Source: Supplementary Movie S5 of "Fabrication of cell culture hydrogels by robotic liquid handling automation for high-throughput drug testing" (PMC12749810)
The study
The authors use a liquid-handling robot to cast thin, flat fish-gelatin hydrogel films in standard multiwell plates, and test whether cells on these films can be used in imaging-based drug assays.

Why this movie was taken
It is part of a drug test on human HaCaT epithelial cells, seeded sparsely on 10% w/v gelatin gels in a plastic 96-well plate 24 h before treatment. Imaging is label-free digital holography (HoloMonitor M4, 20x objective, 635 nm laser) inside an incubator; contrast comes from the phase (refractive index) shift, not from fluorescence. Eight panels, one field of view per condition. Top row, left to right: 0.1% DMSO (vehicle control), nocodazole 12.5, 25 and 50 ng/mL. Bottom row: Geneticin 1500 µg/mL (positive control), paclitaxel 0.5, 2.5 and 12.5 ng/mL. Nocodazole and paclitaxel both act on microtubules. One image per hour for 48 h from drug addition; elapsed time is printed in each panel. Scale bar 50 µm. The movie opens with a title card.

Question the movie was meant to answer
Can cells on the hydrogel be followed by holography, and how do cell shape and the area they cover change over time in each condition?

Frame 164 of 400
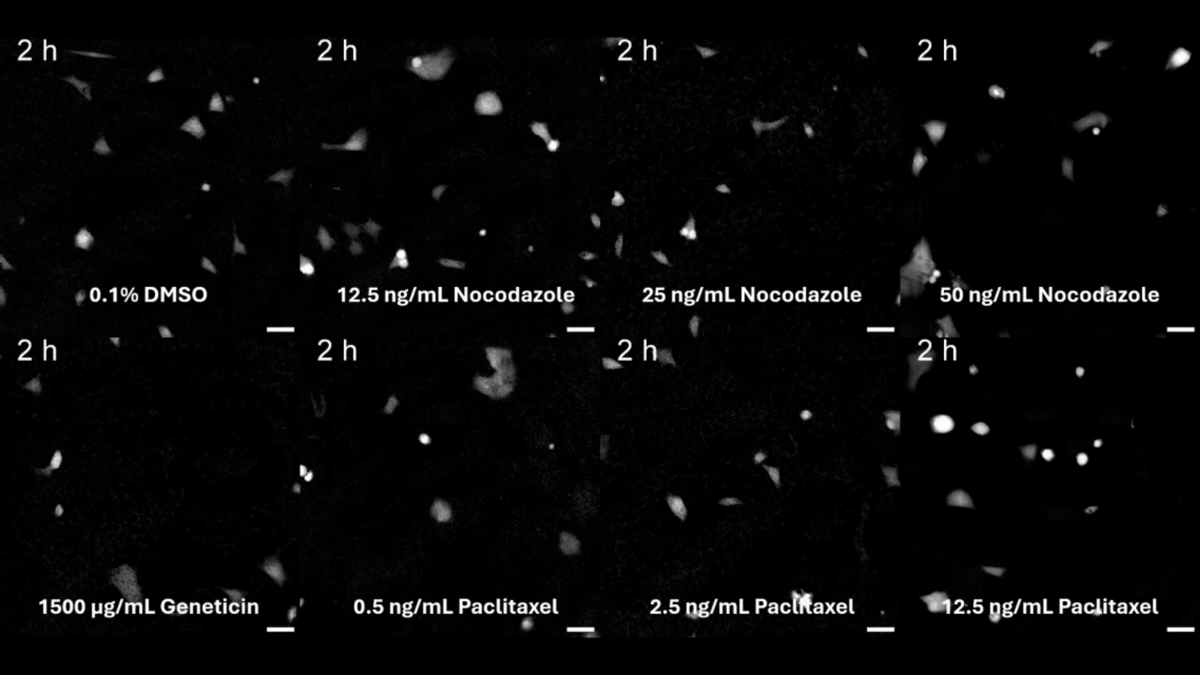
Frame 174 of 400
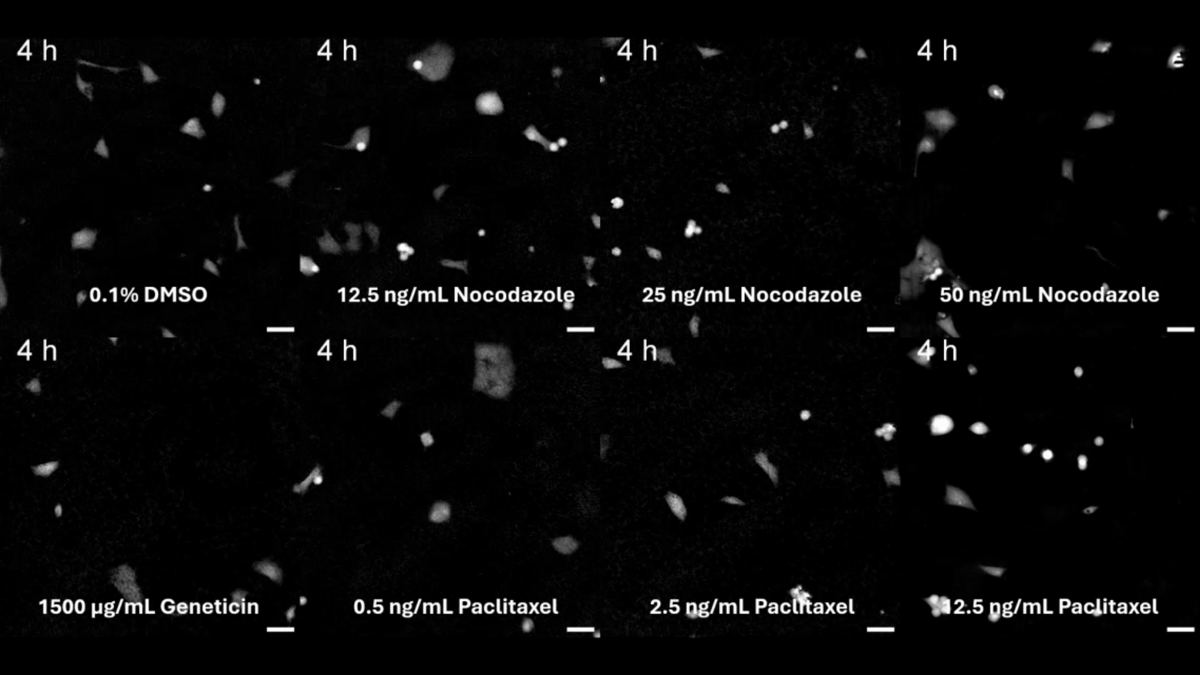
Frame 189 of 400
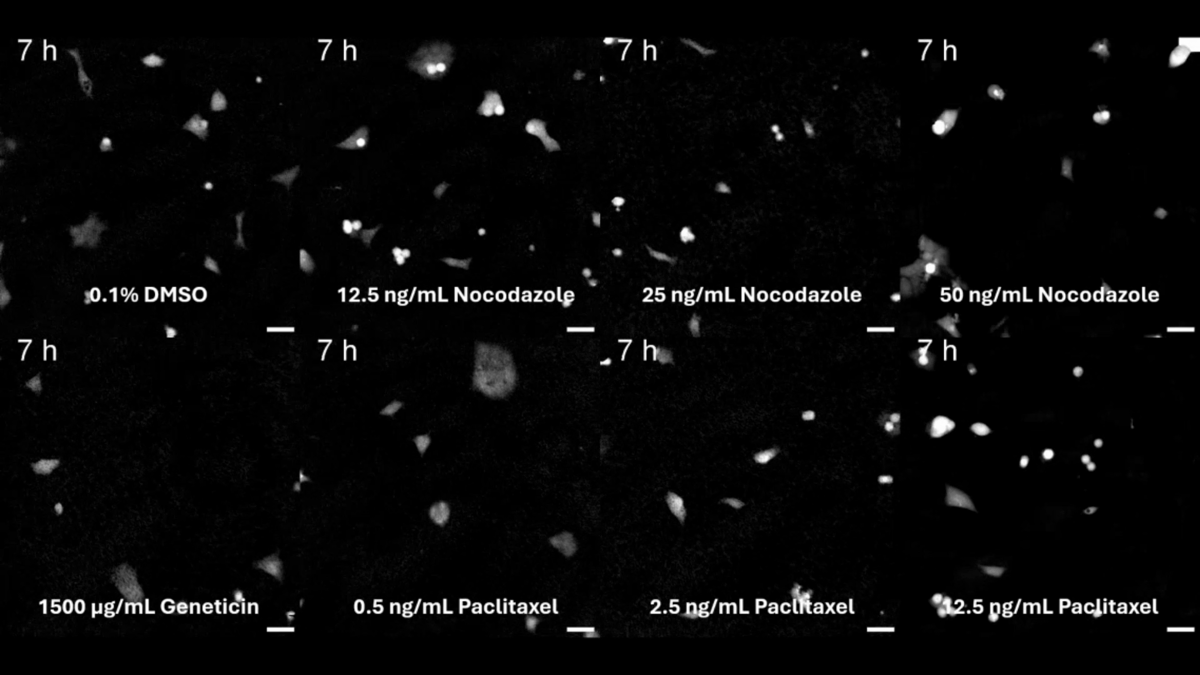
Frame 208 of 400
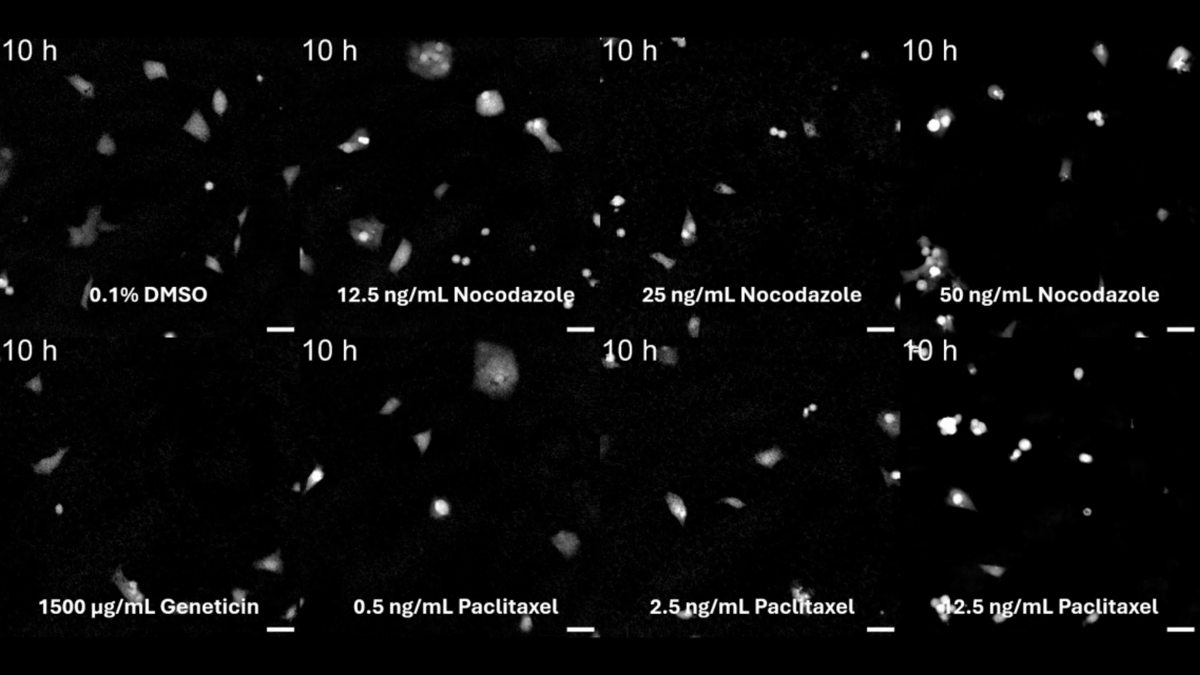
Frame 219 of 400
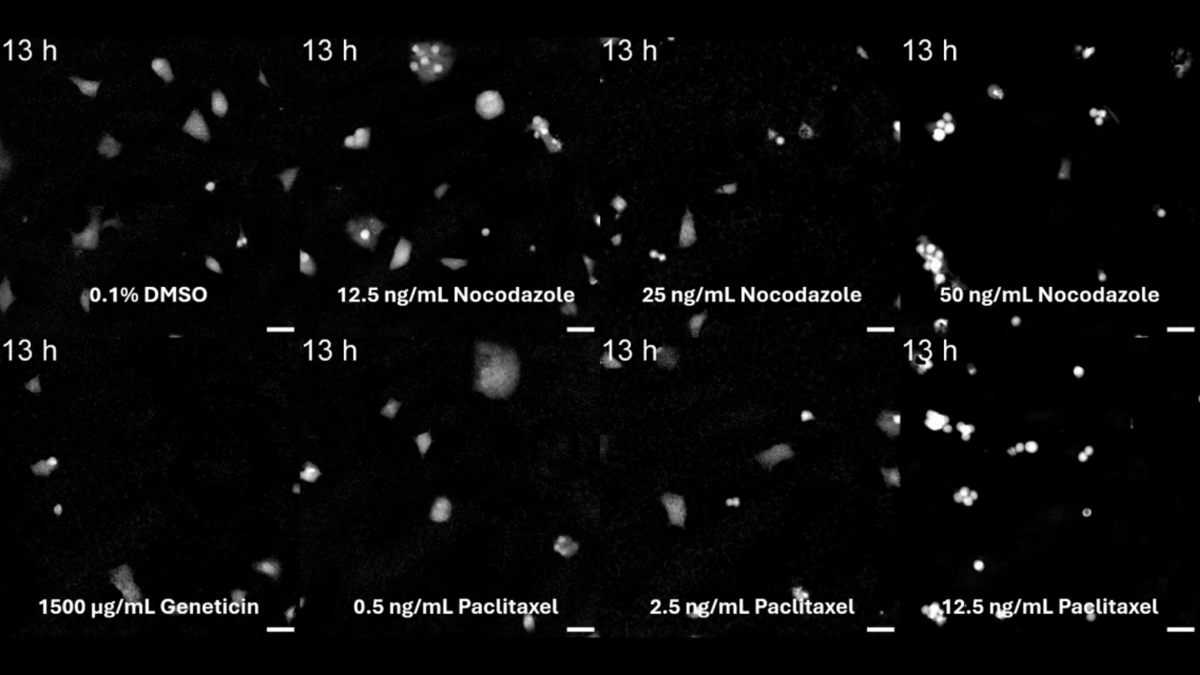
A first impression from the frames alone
Rounding returns in bouts roughly 13-18 h apart, perhaps a label-free trace of clonal cell cycles. Seen: the nearer patch is rounded at 2-3 h, bears round bodies at 17-21 h and 32-35 h, and has one again at 48 h. It also has an off-rhythm bout at 39-41 h. Its left neighbour is a round pair at 12 h, bears a thick body at 25-28 h, and shows several bodies at 43-47 h. Later bouts tend to carry more bodies and last longer, and each patch flattens between them and ends larger. Inference: small clones may be cycling with partly shared timing, sisters drifting apart at each generation. If so, holography could read cycle length and lineage at a dose that still permits growth. The off-rhythm bout and unknown starting cell numbers are real weaknesses.

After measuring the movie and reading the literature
Small cell colonies divide in repeating rounds
In unstained movies, four of ten tracked patches of skin cells showed three or more bouts of round, apparently dividing cells about 13-18 hours apart, as expected if each patch grows from one or a few cells with similar cycle lengths.

What cannot be tested comes first: these holograms carry no nuclear marker, replicate wells are not supplied, and daughters cannot be followed at one frame per hour. Mitosis, founder number and lineage are therefore inferred.

What is seen is clear. At 0.5 ng/mL paclitaxel the nearer patch becomes one bright body at 2 h, then has bouts at 16-21, 31-36 and 38-41 h and a body at 48 h. Its left neighbour rounds at 11 h, is a doublet at 12 h, and has bouts at 25-29 and 43-48 h. Both flatten between bouts and end larger. Summed phase brightness rises 1.7-1.9 fold in 5 of 5 intervals, always short of two.

Clonal division explains this best. Each patch first rounds almost wholly into one body, bodies become doublets, and the patch enlarges. The off-rhythm 38-41 h bout can be read as the second half of the third generation, though by eye only.

The pattern is not general. Of ten tracked patches, four show three or more bouts 13-18.5 h apart: the two flagged, the right-hand paclitaxel patch and one DMSO patch. Singly, near (p=0.018) and right (p=0.0007) pass, left is borderline (0.050), and the other seven do not. Pooled, the flagged pair gives p=0.002 and the other eight p=0.0004, or p=0.008 without the strongest; DMSO loses support without its best patch (p=0.10) and plastic is borderline (p=0.054). Threshold changes do not remove the flagged result, and control lags show no excess. All are exploratory because the lags followed the observation. One small DMSO object grew without visible division.

Shared timing need not be inherited. Simulated clones with independent cycle lengths of 10-15% spread give comparable rhythm, and adding sister correlation barely alters it. So the claim that holography reads lineage, or shows sisters drifting apart, is unsupported; an approximate cycle length is plausible.

Drug arrest as sole cause is unlikely: a DMSO patch shares the rhythm and Supplementary Fig. S10v shows near-control mitotic counts at this dose. Persistent debris elsewhere in the panel looks different from these transient bodies.

The paper reduces holograms to confluency, depicts mitotic rounding and shows a one-generation fluorescent lineage. Division waves in clones are known. What remains is a new setting and readout for ordinary biology.

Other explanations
Paclitaxel-induced mitotic delay as sole cause (0.05). For: a taxane is present and it rounds cells. Against: one of three DMSO patches shows the same rhythm, bodies resolve, and Supplementary Fig. S10v shows mitotic counts at 0.5 ng/mL near the control level. A mild lengthening is not excluded: 13-14 h intervals in one DMSO patch versus 14-18.5 h in three paclitaxel patches is too few to judge.

Cell death or blebbing (0.02). For: dying cells are also bright and round. Against: debris at the left edge persists from 16 to 48 h without re-spreading, unlike these bodies.

Crawling, contraction or cells riding on top (0.03). Against: does not explain doublets or mass gain; not excluded for single dim bodies.

Display, focus or drift artefact (under 0.01): neighbours round at different hours.

Clock shared across the well (low): first bouts differ between patches.

Random bout times: disfavoured for the pair (p=0.002, exploratory); not rejected for 7 of 10 patches singly.

Independent similar cycle lengths versus inherited timing: simulation cannot separate them.

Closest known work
Nearest, opened: PMC13473582. Human bone-marrow stromal colonies grow in near-synchronous division waves, strongest early, traced by time-lapse. Same: waves within clones, drifting apart. It shows kin correlation with 32 colonies; we cannot. Left as new: only the setting (HaCaT, gelatin gel, low paclitaxel and DMSO) and the readout (hourly holography with patch mass).

PMC7018508, opened: related cells have correlated cycle lengths. Untested here.

PMC10551030, opened: rounded mitotic cells and progeny annotated by label-free DIC. Same sign of mitosis.

PMC9090323, opened: dry mass of a lineage through two full cycles in suspension cells; different instrument.

PMC9005622, opened: quantitative phase imaging with FUCCI through the cell cycle.

PMC8870653, not opened: population dry mass over 24 h by digital holography.

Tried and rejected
Stricter bout threshold missed visible near-patch bouts (near p=0.56) and crashed. Body counter under-counted, so counts are by eye. Tracking of the below patch failed in a check, repaired in a check. A check's 'other nine' and DMSO pools include the small DMSO object, whose steadily round shape gave a false rhythm (p down to 0.00); a check excludes it. Paclitaxel-specific reading and inherited timing were dropped as unsupported.

